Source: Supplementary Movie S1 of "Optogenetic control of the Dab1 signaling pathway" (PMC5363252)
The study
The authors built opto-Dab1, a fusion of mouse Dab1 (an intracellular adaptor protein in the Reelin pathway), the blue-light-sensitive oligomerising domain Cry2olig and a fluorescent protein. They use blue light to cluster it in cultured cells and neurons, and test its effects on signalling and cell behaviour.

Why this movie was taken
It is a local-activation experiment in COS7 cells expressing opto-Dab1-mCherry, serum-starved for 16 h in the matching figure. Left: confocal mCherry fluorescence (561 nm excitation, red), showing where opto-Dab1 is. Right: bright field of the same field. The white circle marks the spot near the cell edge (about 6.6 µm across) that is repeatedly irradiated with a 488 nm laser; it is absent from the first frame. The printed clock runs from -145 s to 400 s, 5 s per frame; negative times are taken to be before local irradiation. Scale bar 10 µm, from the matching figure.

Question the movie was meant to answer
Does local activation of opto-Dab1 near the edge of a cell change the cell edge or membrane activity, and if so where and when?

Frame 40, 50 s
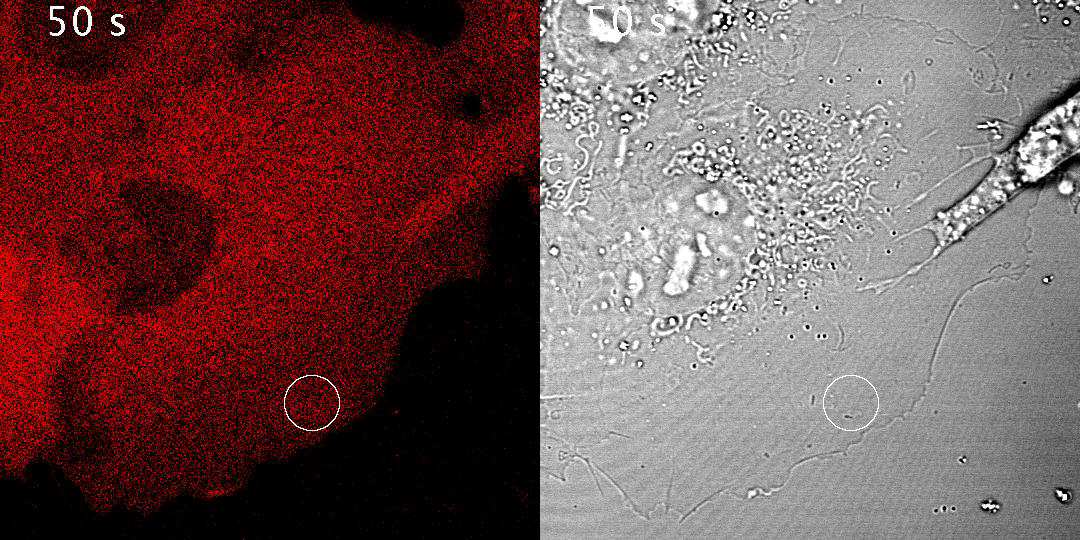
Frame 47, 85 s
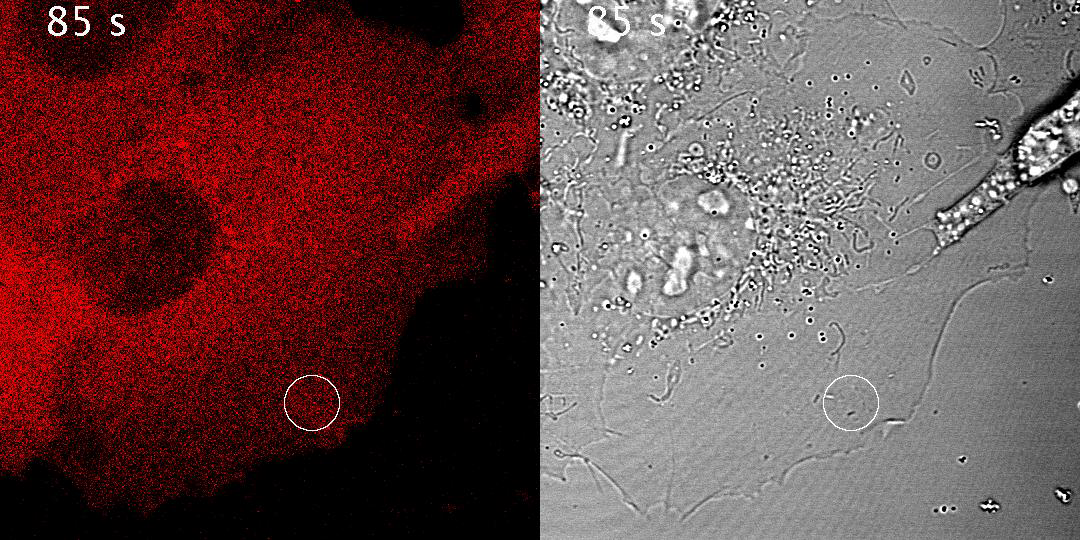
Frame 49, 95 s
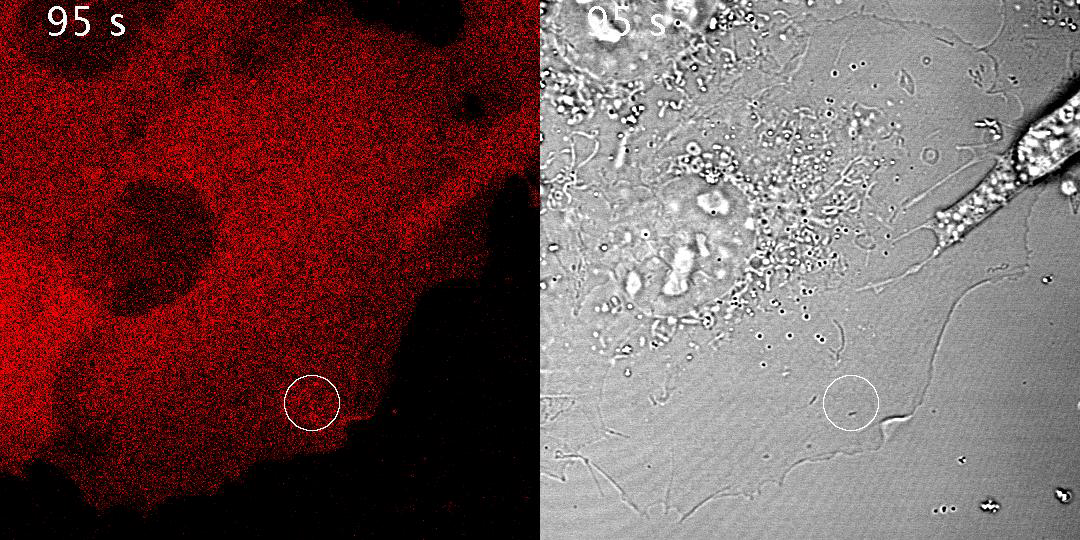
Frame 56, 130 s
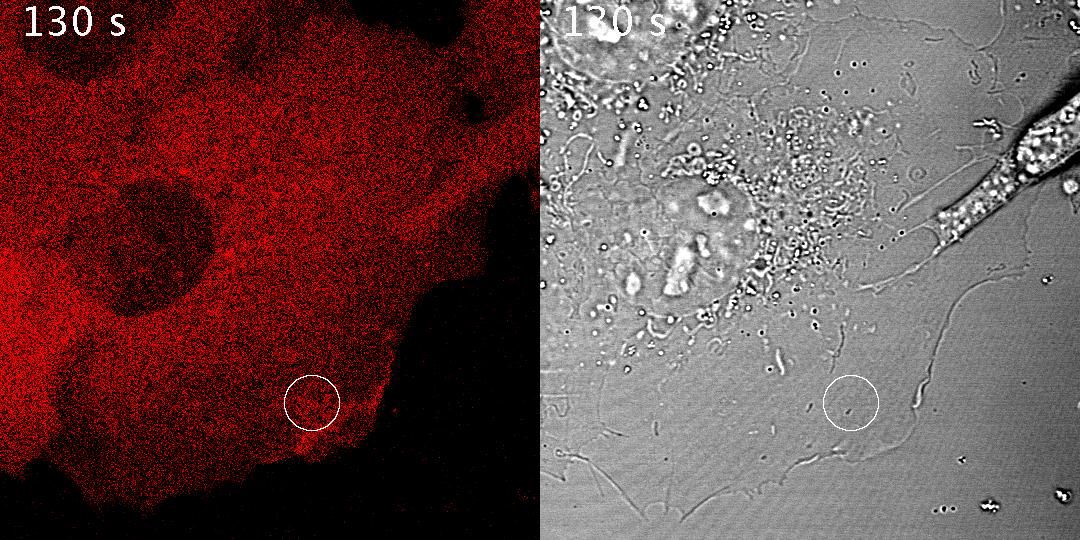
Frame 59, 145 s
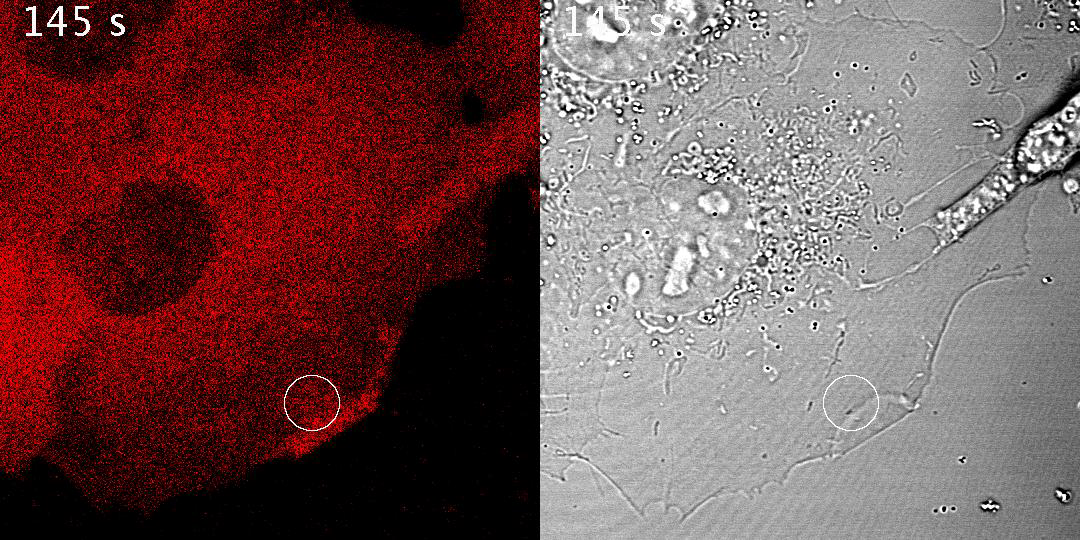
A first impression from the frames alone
Opto-Dab1 accumulates, then the edge moves, and only later can clusters be resolved. Seen: opto-Dab1 in the spot exceeds comparable unlit lamella from about 20-35 s. The nearest margin starts to creep out at about 60-70 s. A coarse, position-stable texture appears only from about 225-235 s. Inference: small oligomers, perhaps membrane-bound, may already signal, and visible Cry2olig clusters may be a late product rather than the active species. Noise and focus may have hidden earlier clusters.

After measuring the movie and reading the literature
Protein gathers, edge moves; cluster timing undecided
In one cell, a light-clustered signalling protein builds up in the lit spot within about 20–35 s and the nearest cell edge moves about 30 s later, but the movie is too noisy to tell whether clusters were already there before the edge moved.

What is missing comes first. No activity sensor, TIRF or light-dose series accompanies this movie, so which assembly signals is untested, and the full order could be followed in only one wild-type cell of one testable.

In that cell the first two steps hold. Opto-Dab1 gathers in the lit spot from about 20–30 s, measured against unlit lamella on the left. A focus or acquisition step at light-on brightens thin lamella everywhere but leaves that ratio unchanged. The edge facing the spot starts out at about 55–65 s: a brightness-normalised edge moves 0.13 µm by 55 s and 0.30 µm by 65 s, while the far margin and the near margin of the 5F control cell in Movie S3 stay within 0.08 µm. A simpler threshold gave an earlier onset, but it also grew in S3, so it was dropped. Ruffling follows at 75–85 s.

The third step is real as a visibility threshold, not as a switch. Grain stable enough to beat unlit positions of similar brightness is secure only from about 210–255 s, close to the reader's date. It climbs before that, and the final pattern is partly recognisable from about 115–155 s.

Could earlier clusters have been seen? Before about 50 s, no. Only 12% of the spot signal was then recruited protein, against about 55% late, and the late texture planted at a quarter of its contrast is invisible. Absence of grain before the edge moves is therefore uninformative.

After 50 s the evidence is divided. For a detection limit: in S3, texture per recruited protein shows no clear rise (0.14–0.20), and in S1 its minimum falls while ruffles cross the spot. Against it: a model with a constant clustered fraction over-predicts S1 texture from 50 to 215 s, texture per recruited protein then doubles, and S3 itself clears its null only from 130–175 s. I put detection limit, aided by ruffles, at about 60% and late coarsening with small oligomers signalling first at about 30%. Movie S3 also shows accumulation and texture without edge movement, as the paper reports for 5F; this does not say which wild-type assemblies act.

The source paper reports recruitment, puncta, a PIP3-probe response within about 60 s and protrusion, and calls each cluster a functional unit. It does not time cluster visibility against the edge. Work on other proteins already links CRY2 oligomer order or clustering speed to output. What remains is one cell's timing, of modest interest.

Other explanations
1. Small oligomers signal first and coarse clusters are a late product (the reader's inference), about 30%. For: edge at 55–65 s precedes secure texture by about 150 s; S1 texture shortfall from 50 s and late doubling per excess. Against: clusters could not be seen before about 50 s; no rise per excess in S3 (n = 1; mutant). The paper says ~96% of clusters are Crk-SH2 positive at 300 s in TIRF, which fits active clusters but excludes neither view.
2. Focus or acquisition step makes the accumulation: rejected; the left ratio is flat at 5–10 s and rises later.
3. Ruffling or thickening brightens the spot: contributes later, but the rise at 20–50 s precedes edge movement, and S3 accumulates without edge movement.
4. Spontaneous edge movement: about 5%; far margin of the same cell is flat, and the paper has 28 opto-Dab1 cells against 21 5F cells.

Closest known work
Nearest: PMC5363252 (opened; source). Same construct and same cell; reports recruitment, puncta, Akt-PH and protrusion. What is left as new is only the one-cell timing of accumulation, edge and resolvable texture.
PMC8292983 (opened, abstract passage): Zap70:LAT clusters signal and 1:1 heterodimers do not; same question of higher-order assembly, other proteins.
PMC12447120 (opened, passages): Cry2 variants give graded NF-κB output, Cry2olig highest; other pathway.
PMC5482817 (opened, passages): faster CRY2 clustering gives faster Ca2+ and ERK responses; no edge movement.
PMC9418249 (opened, passages): local CRY2olig clustering with 10–40 s delay by distance, and separate PI3K-recruitment ruffling; no Dab1.
PMC5601944 (opened, one passage): CRY2 variants of low and high oligomerisation; no matching time order.

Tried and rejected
Fixed-threshold edge area: biased early, since it also grows in S3; replaced by a normalised edge. In S3 the normalised far margin drifts +0.16 µm by 165 s, with up to 16% of far bins >0.5 µm out, while its near margin does not. Automated bright-field edge correlation: failed its positive control (0–2 of 8 near segments flagged even during the visible 80–110 s ruffle), so its null result is not counted. Right lamella control drifts through the focus step. Simulated shot-noise null for texture is too lenient (0.13–0.25) compared with real unlit positions (0.57–0.76). Constant-cluster-fraction simulation uses a gamma noise model and frozen late pattern and ignores ruffles; its shortfall is reported as evidence against the best reading. S2 texture is dominated by the edge crossing the circle. BF debris contrast steady after 0 s (about 13–14), no sign of large focus drift.

